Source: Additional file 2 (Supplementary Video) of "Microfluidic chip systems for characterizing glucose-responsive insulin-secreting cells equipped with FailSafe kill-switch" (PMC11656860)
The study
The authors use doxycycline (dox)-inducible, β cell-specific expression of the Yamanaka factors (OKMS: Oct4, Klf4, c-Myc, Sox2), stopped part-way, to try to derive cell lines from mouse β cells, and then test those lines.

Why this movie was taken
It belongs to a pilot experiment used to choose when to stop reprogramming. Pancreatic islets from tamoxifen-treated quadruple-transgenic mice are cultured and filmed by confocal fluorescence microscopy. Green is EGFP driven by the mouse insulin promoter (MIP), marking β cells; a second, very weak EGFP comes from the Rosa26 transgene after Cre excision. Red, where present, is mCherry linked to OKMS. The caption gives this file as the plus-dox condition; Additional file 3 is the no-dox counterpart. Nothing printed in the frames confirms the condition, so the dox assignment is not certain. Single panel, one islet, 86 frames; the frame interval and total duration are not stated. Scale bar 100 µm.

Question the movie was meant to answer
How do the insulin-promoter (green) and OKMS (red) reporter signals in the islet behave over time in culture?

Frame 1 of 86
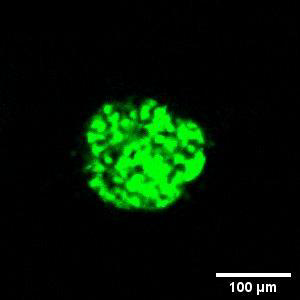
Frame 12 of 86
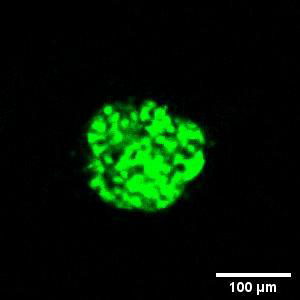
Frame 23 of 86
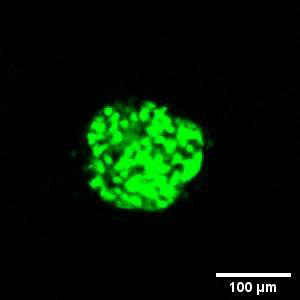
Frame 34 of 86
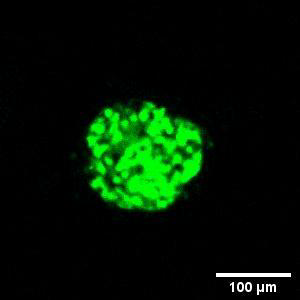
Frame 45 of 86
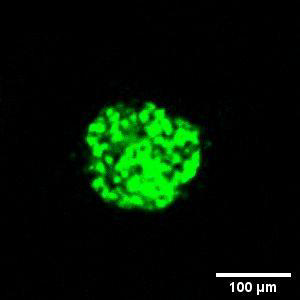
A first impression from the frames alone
An islet captioned plus-dox never shows OKMS-mCherry, while its captioned no-dox counterpart does. In the frames, no cell gains mCherry above background from start to end, and most β cells keep strong insulin-promoter EGFP. My earlier comparison with Additional file 3, captioned no-dox, found mCherry spreading through most of that islet as EGFP fell. A doxycycline-controlled OKMS cassette is expected to behave the other way round. The inference is that the files or captions are swapped, which matters because the pair informed when to stop reprogramming. If the caption is correct, this islet failed to induce despite dox, which would be a finding about Cre recombination or transactivator efficiency.

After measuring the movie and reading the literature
Two islet videos appear to have swapped captions
The islet video captioned as receiving the reprogramming drug never turns red, while the "no drug" video turns almost wholly red and shows what looks like the same islet that the paper's own figure labels as drug-treated, so the two files or captions were very probably exchanged.

No record of which islet received drug could be checked: acquisition metadata and the raw red channel are unavailable, and there is one islet per condition. What follows is shown in pixels unless marked as inference.

In these mice β cells should turn red (mCherry, linked to the reprogramming factors) only with doxycycline, while insulin-promoter green fades. The main movie, captioned plus-dox, stays green. In 0 of 86 frames does smoothed islet red exceed 40, and its mean stays between 6.5 and 6.9. Six stray red pixels in three frames go the other way, but they are smaller than a cell and do not persist. Synthetic red cells of amplitude 30 were recovered in 55 of 60 trials and of 20 in only 11, so dimmer mCherry, or a red layer left out at export, cannot be excluded.

Green falls 11% (18% area-integrated). Of the mean drop, 41% is one step at frames 51-52 where the section changes; the rest is unexplained.

Additional file 3, captioned no-dox, has red in 85 of 85 frames. Red spreads from 2% to 84% of the islet while green falls 45%. Its caption denies mCherry; the main movie's caption promises a progressive rise. Two of two movies therefore contradict their captions, and each fits the other's.

The source figure gives the most direct evidence and also a complication. In Additional file 1b, the left islet of the dox(+) day 6 panel resembles frame 20 of "no-dox" file 3. The left islet at dox(+) day 13 resembles frames 46-50 in both colours, including the slits and gaps in the red. The authors thus appear to label this very islet dox(+). However, the dox(-) day 35 green panel resembles the same islet at frames 1-3, and at least two dox(-) islets look repeated between days 13 and 28. These matches are by eye; numeric registration was not possible. The stills favour a swap two panels to one, but they are not a clean independent control.

Inference: a swap of files or captions, about 94%. The literal reading needs non-induction with drug and massive induction without it, about 2%. Patchy Rosa26-rtTA induction (PMC3990578) and dox-free reprogramming (PMC4551988) are precedents for each part separately.

The first reader's observation is confirmed and its swap inference supported. The cause of the exchange is untested. The day-21 decision also cites Additional file 1, so the swap alone does not overturn it, but the apparent repeats in that figure deserve checking by the authors. This is a labelling problem, not a biological finding.

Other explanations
1) Captions right; this islet failed to induce despite dox: about 2%. For: R26-rtTA induction is weak or patchy in most solid organs including pancreas (PMC3990578); n = 1 islet. Against: it leaves Additional file 3 unexplained, and the caption promises progressive mCherry.
2) Captions right; Additional file 3 is dox-independent induction: about 1-2%. For: dox-free teratomas in another reprogrammable mouse (PMC4551988); the day 35 dox(-) panel looks like this islet. Against: two dox(+) panels look like it too, and rival 1 would be needed as well.
3) Only file 3 is mislabelled, or both movies show dox(+) islets with the red layer omitted or scaled out of the main file: about 2%. Injection tests cannot detect an omitted layer. Against: a caption promising visible mCherry; green stays high and the islet compact.
4) Dim mCherry below about 30/255 hidden by compression: not excluded (11/60 found at amplitude 20), but it would not be the increase the caption describes.
5) Dox carry-over from the two-week tamoxifen+dox diet (Methods, stated for triple-transgenic mice): could give the red cells at frame 1 of file 3, but is a poor explanation for continued spread.

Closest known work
Nearest: PMC11656860 itself (opened). Same: Additional file 1b shows dox-dependent mCherry rise and EGFP loss, apparently with the file 3 islet labelled dox(+). Left as new: only the mismatch between movie contents and captions, and the apparent use of one islet in both dox rows; no new biology.
PMC4551988 (passages opened): dox-free reprogramming attributed to leak; different transgene, in vivo, no islets.
PMC3990578 (passages opened): weak or patchy R26-rtTA induction in pancreas; acinar tissue, no OKMS.
PMC6123410 (passages opened): interrupted OSKM reprogramming in alveolar cells; same strategy, different tissue, no caption issue.
PMC5035045: search result only, not opened.

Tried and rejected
Hidden red by gain and by mean projection: none. Late rise in summed red: background, not islet. Isolated red pixels in 3 of 86 frames: compression-sized, not persistent. EGFP loss in the main movie as slow reprogramming: 41% of it is one step with a changed section; the other 59% is not explained, though focus drift is possible. Absolute green between files: scaling unknown and scale bars differ (75, 69 px). Green loss specifically in red cells of file 3: not shown; green is higher in red-bright than red-dim pixels in all six later frames measured, the dim mask including gaps. Numeric matching of movie frames to the figure: not possible, the figure file is not in the sandbox. Treating Additional file 1b as a clean independent control: rejected because of the apparent repeats.

